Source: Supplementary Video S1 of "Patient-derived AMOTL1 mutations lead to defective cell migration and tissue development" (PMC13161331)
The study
AMOTL1 is a Motin family protein linked to cell junctions, polarity and movement. The authors express normal AMOTL1 or variants found in people with congenital defects in cultured cells and zebrafish embryos, and compare the effects.

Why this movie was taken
It is a wound healing assay with MDCK (dog kidney epithelial) cells. Cells were grown to a dense monolayer in a two-well culture insert; removing the insert left an open space (the "wound"). Three panels side by side, labelled from left to right: Control (cells without added AMOTL1), WT (cells overexpressing normal human AMOTL1) and R157C (cells overexpressing AMOTL1 with arginine 157 changed to cysteine). Greyscale live-cell images from an Olympus scanR station; no fluorescent marker is indicated, and they look like transmitted light, though the paper does not state the mode. The printed clock runs from 00:00 to 23:57, read as hours:minutes, in line with the 24 h of filming in the methods. Frame interval and scale are not given.

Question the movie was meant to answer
How do the cell sheets and the open space change over time in each panel, and do the three panels differ?

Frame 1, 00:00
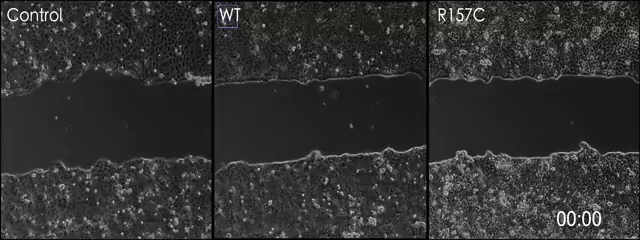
Three MDCK sheets, each split by a cell-free strip, are about to close it by collective migration. MDCK cells form a polarised epithelium, held together by tight and adherens junctions linked to cortical actin. In such sheets, losing neighbours on one side is known to turn edge cells into migrating cells: Rac and Arp2/3 drive lamellipodia into the space, while cadherin junctions pass tension back so that follower rows move too. Motins such as AMOTL1 sit where these activities meet, binding junctional partners, actin and YAP, so extra normal or R157C protein could alter protrusion, cohesion, crowding or proliferation.

At time zero the sheets are confluent up to their margins and the gaps are bare and roughly equal in width (the control's is slightly wider), so the panels start from a similar distance. No broad lamellipodia or leader-cell fingers are evident; the small bumps along the margins probably remain from lifting the insert, which leaves an opening with little cell damage. The control's upper margin is already uneven. The R157C sheet is brighter and grainier, which may mean tighter packing or thicker cells and could itself affect speed, but single cells are too small here to count. The bright round cells on all sheets are probably mitotic, extruded or dying; without a label they cannot be told apart, and they are no more numerous in R157C than in the control.

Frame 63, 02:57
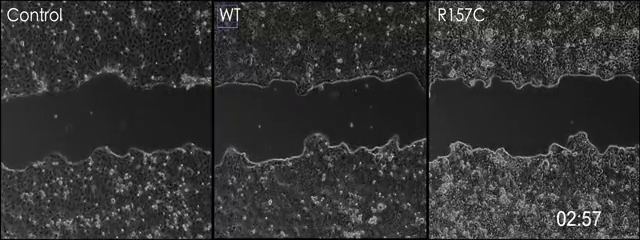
The edge cells have switched from resting epithelium to migration, unevenly along the margins. Control and WT cells advance from the first minutes at a nearly steady pace, so no lag is visible; the R157C picture is barely refreshed during the first hour, so its start cannot be timed. Multicellular lobes swell into the space in all three sheets, several from the small bumps present at the start. Those bumps, which I put down to insert removal, seem to have acted as seeds. In other MDCK gaps, protruding edges carry more lamellipodia yet advance more slowly than inward-curved ones (PMC4510701), so leader cells or weaker local restraint may matter more here. The lobes stay continuous with the sheet, so junctions are probably towing followers. Three hours is short for proliferation to explain this.

Control cells advance along the whole lower margin and about 60% as far at the upper one. WT and R157C cells advance mainly in lobes, while many stretches between move little. There a smooth, bright rim suggests thick, poorly spread edge cells, perhaps held by a contractile actomyosin cable, though actin is not labelled. WT and R157C look alike so far, with about 84% and 87% of their space still open (control 82%), so this patchiness cannot yet be assigned to the variant.

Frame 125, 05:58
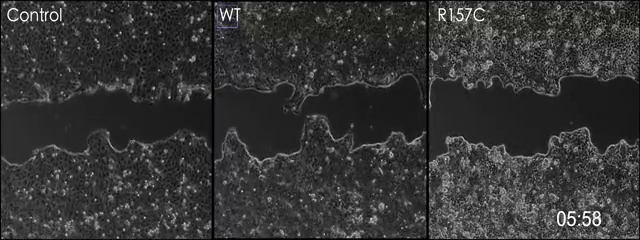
The three sheets are starting to diverge in how they migrate. Control cells now advance from both sides: the upper margin, which I had described as lagging, has moved forward, filled its broad recess and become ragged and low in contrast, as expected if edge cells flatten and spread over the substrate.

WT cells concentrate their advance in narrow multicellular fingers. One from each side has lengthened steadily and the two nearly meet, while the edges between them scarcely move. Leader cells probably pull followers through junctions here, with resisting neighbours keeping the fingers narrow. R157C cells advance least: their lobes broaden more than they lengthen, leaving a wide gap, with about 78% of the space open against 65% in WT and 56% in control. Weaker protrusion or stronger cohesion could explain this, but so could tighter packing, which their grainy texture suggests without proving.

Beside the growing control lobe, a smooth concave rim creeps forward only about a third as far as the lobe, so the bay deepens. Such lagging edges therefore do not require added AMOTL1. A tensile actin cable may lie along it, but in other MDCK gaps inward-curved edges with a cable advance faster than protruding ones (PMC4510701), so a cable alone would not explain the lag.

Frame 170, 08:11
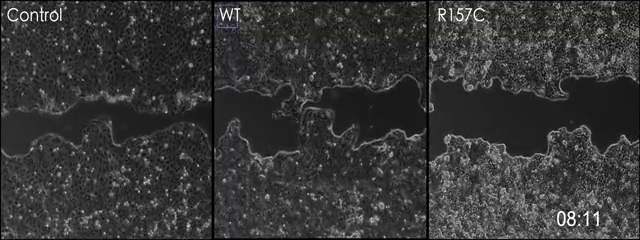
The control cells now advance along nearly the whole of both margins, so their strip narrows much faster than the others: about 30% of it is open, against 50% in WT and 72% in R157C. The concave rim beside the lobe now keeps better pace and becomes shallower on its far side. If an actin cable restrains it, the hold is partial, and spreading neighbours or purse-string tension could carry it along.

WT cells have apparently bridged their gap at one point: the opposing fingers slide alongside each other and seem to touch, though overlap is hard to exclude without a junction marker. The lower finger slows from about 07:15 and its tip flattens, as expected if contact suppresses its lamellipodia. Most other WT edges scarcely move, so bridging has not yet triggered zippering.

R157C cells still gain little ground. Their upper lobe creeps forward and bends sideways over a smooth, almost stationary bay. Tighter packing remains a possible alternative to a variant effect.

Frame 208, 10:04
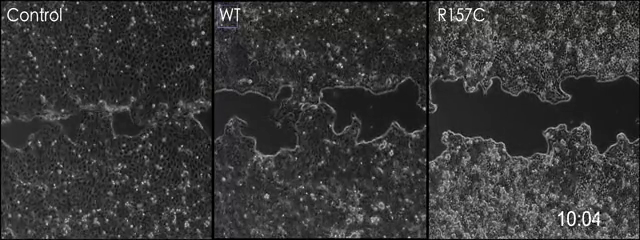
The control sheets now meet and begin to merge, so closure shifts from migration into open space to zippering. A lobe from each side touches first, at about 09:00, and contact then spreads back along the facing margins; by about 09:45 the older lower lobe also reaches the opposite sheet, cutting the strip into separate openings. Where margins meet, the bright rim breaks up and cell texture becomes continuous, as expected if contact suppresses lamellipodia and cadherin junctions form, though no junction is labelled. The enclosed opening shrinks mainly from the contact corner, while its steep, smooth side barely moves. That favours zippering and crawling over a uniform purse-string.

WT cells consolidate their bridge: the lower finger's bright tip fades into the opposing cells, supporting real contact. The bridge broadens only slightly, and the bays beside it remain open, so contact alone is not enough for rapid zippering; nearby margins must also advance.

R157C cells creep forward at most, still without bridging.

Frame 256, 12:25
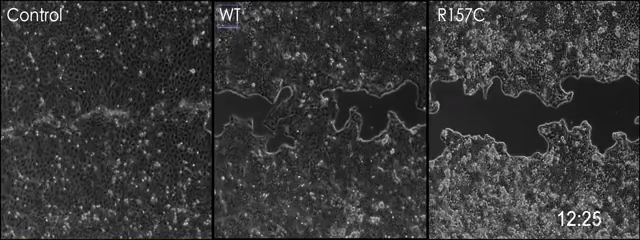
The control cells have closed essentially the whole visible strip, leaving at most a sliver at the field edge. The enclosed opening disappears first, by about 11:14. Its steep side holds position while cells from the contact corner spread up against it, supporting crawling and zippering over a uniform purse-string. The other opening narrows from its contact end and seals by about 12:25. Cell texture becomes continuous across most of the join, but a bright ridge persists, probably cells compressed or piled up where the fronts collided.

WT cells now widen their bridge, mainly on one flank: thin, low-contrast cells spread sideways into the adjoining bay, almost pinching off a pocket. The opposite flank advances less. My view that contact had not triggered zippering needs softening: it has begun, slowly and unevenly, where bridge cells spread.

R157C cells bring two opposing lobes slightly closer, without contact. Their other margins hardly move, so they still lack a bridge from which to zipper.

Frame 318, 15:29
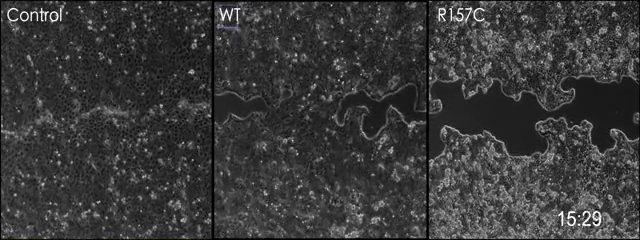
WT cells now turn their bridge into a broad band of continuous epithelium. Between 12:25 and about 13:55, thin, spread cells fill the almost pinched-off pocket and its bright rim breaks up. The rounded inlet beside the upper finger then fills too, and the adjoining bay shortens and narrows. These concave corners probably close readily because cells can crawl in from several sides, although purse-string tension could contribute. The opposite flank remains slower: its lower finger broadens and hooks sideways rather than bridging, while the upper corner rounds inward. Closure is therefore still local.

R157C cells bring their central lobes closer, with the upper and lower lobes advancing by similar amounts, but a thin cell-free gap still separates them. Most other edges barely move, so protrusion persists locally without recruiting the whole margin.

Control cells remain closed, including the former sliver. Their collision ridge persists, suggesting that restoring continuity is faster than relieving crowding or piling at the seam.

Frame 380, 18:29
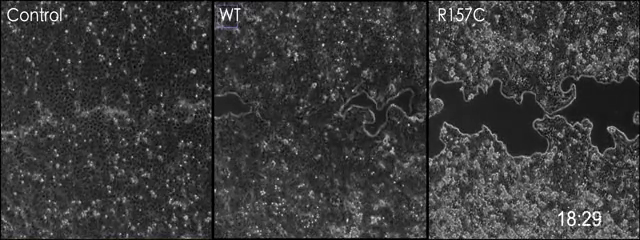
WT cells now advance on both flanks of their bridge, so closure is spreading beyond the favoured side. On the previously slower flank, the lower finger broadens sideways and its rounded inlet beside the bridge fills by about 17:30. From about 16:00 a blunt lobe from the upper sheet pushes down toward it, leaving only narrow channels and a deep pocket. No new bridge has clearly formed, but these lobes are splitting the opening into smaller spaces. On the other flank, the bay keeps shortening from its bridge end, consistent with zippering.

R157C cells apparently make their first contact at about 18:00 to 18:30, when the tip of the upper lobe reaches the lower one. The bright rim between them persists, so junctions may not have formed. The wide bays on either side still shrink, but slowly, by about a tenth and a twentieth over three hours, as lobes and cells entering from beyond the field edge creep inward. This suggests that edge advance, rather than contact alone, still limits closure.

Control cells stay closed, and their collision ridge stays about as bright as before while its outline becomes more irregular, so cells at the seam may be rearranging without relieving the crowding.

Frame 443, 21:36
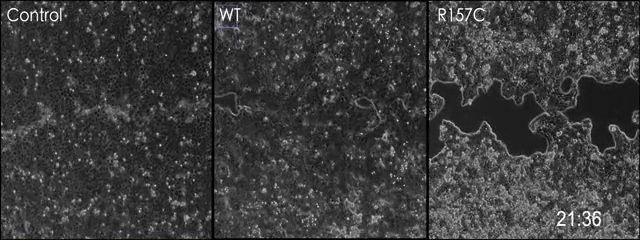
WT cells finish most of their slower flank by colliding and then zippering. The upper lobe meets the lower margin at about 19:30, splitting the opening in two. The lobe's cells then spread down into the deep pocket and press against the lower finger, leaving by 21:36 a small opening, a fading seam and a sliver near the field edge. Cells can advance on several sides of such small spaces, so crawling probably dominates, with possible purse-string help. The bay on the other flank shortens only slowly.

R157C cells now form a convincing bridge: contact widens on one flank and the rim between the lobes partly breaks up. The upper lobe's hooked arm also curls back to its own sheet, enclosing a small round hole whose smooth rim could be under tension. The larger bay narrows slowly, by about an eighth in three hours, as its facing lobes and cells from beyond the field edge creep closer; the smaller bay changes less. Local merging therefore works while edge advance remains poor.

Control cells stay closed, and bright patches persist along the seam, so crowding or piling there is not yet resolved.

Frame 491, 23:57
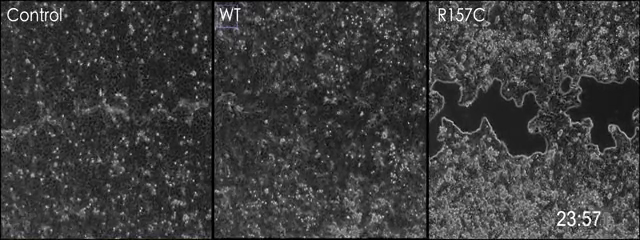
WT cells complete closure across nearly all of the visible strip, about eleven hours after the control. Their small opening shrinks from all round, is still ringed at 22:46 and seals by about 23:20. From about 22:35 bright creases radiate from it, as expected if a tense ring pulls on the surrounding cells, so purse-string tension probably helps, though crawling cannot be excluded. The last bay, slow until now, narrows to a bright pucker by 23:57, perhaps with a pinhole left, probably because its margins are now close enough to meet.

R157C cells strengthen their bridge: the rim between the lobes breaks up and cell texture becomes continuous. The small round hole contracts little, and the wide bays shrink by only about 7% each, leaving a little over 40% of the original space open. Joining still works while advance into open space remains slow. The R157C sheet has also brightened by about a third since the start while the control has not, which could mean thickening, rounding or piling of its cells.

Control cells stay closed, their seam still bright in patches.

In this field, extra normal AMOTL1 accompanies slower closure and R157C a much stronger delay. That suggests an exaggerated or altered AMOTL1 activity rather than simple loss, possibly through cohesion, tension or protrusion, but expression level and possible tighter packing of the R157C sheet remain uncontrolled here.

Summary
MDCK sheets close a gap in two steps: edge cells crawl into the space, towing followers through junctions, then opposing fronts meet, stop and zipper together. Molecular roles here come from other work, as nothing is labelled. All three sheets start with similar gaps (00:00). Control and WT cells advance from the first minutes (the R157C start is hidden by an unrefreshed picture), and all send out multicellular lobes by 02:57. Control cells recruit nearly the whole margin by 08:11, touch at about 09:00 and close by about 12:25, leaving at most an edge sliver that seals by about 13:00. WT cells advance mainly through narrow fingers, apparently bridge at about 08:11, and spread closure unevenly from that bridge. They seal nearly everything by 23:57, perhaps leaving a pinhole. R157C cells advance in a few slow lobes, make first apparent contact at 18:00 to 18:30 and form a convincing bridge by 21:36, but a little over 40% of their space is still open at 23:57, in wide bays that shrink slowly. The differences therefore lie mainly in how much of the edge migrates.

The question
The three panels clearly differ in this field: control closes fastest, WT takes about twice as long, and R157C stays open. At 05:58 about 56%, 65% and 78% of the space is open in control, WT and R157C; at 12:25, 0%, 23% and 64%; at 18:29, 0%, 3% and 52%. The form of advance differs too: broad in control, finger-led in WT, sparse and local in R157C (05:58 onward). The movie answers what happens, but only partly whether AMOTL1 causes it. One field per condition is shown, expression levels are unknown, and the R157C sheet looks different from the start. Both AMOTL1 sheets being slower argues against simple loss of function, without proving a gain.

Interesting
First, R157C cells bridge and their seam gains continuous texture (21:36 to 23:57) while neighbouring bays shrink only slowly. Joining may be spared while edge advance fails; moderately confident. Test with E-cadherin and Rac reporters, and by pushing fronts into contact.

Second, smooth concave edges lag beside active lobes, even in control, where one moves a third as far as its lobe by 05:58. In other MDCK gaps the reverse holds: inward-curved edges, with actin cables, outrun protruding ones (PMC4510701). Leader cells or local restraint may override geometry here, and AMOTL1 may strengthen this; the lag is clear, the cause a guess. Test with live actin and myosin imaging, laser cutting of the rim, and mild myosin inhibition.

Third, the R157C sheet is brighter and grainier at 00:00 and brightens by about a third by 23:57, WT somewhat less and control not at all, while the empty space keeps its brightness. Thicker, piled or rounded cells would do this, through altered growth, YAP signalling, extrusion or simply seeding, and might themselves slow spreading; confident about the trend, not the cause, and cell density could not be measured. Test with nuclear counts, division and death markers, YAP localisation, and wounds at matched density and expression.

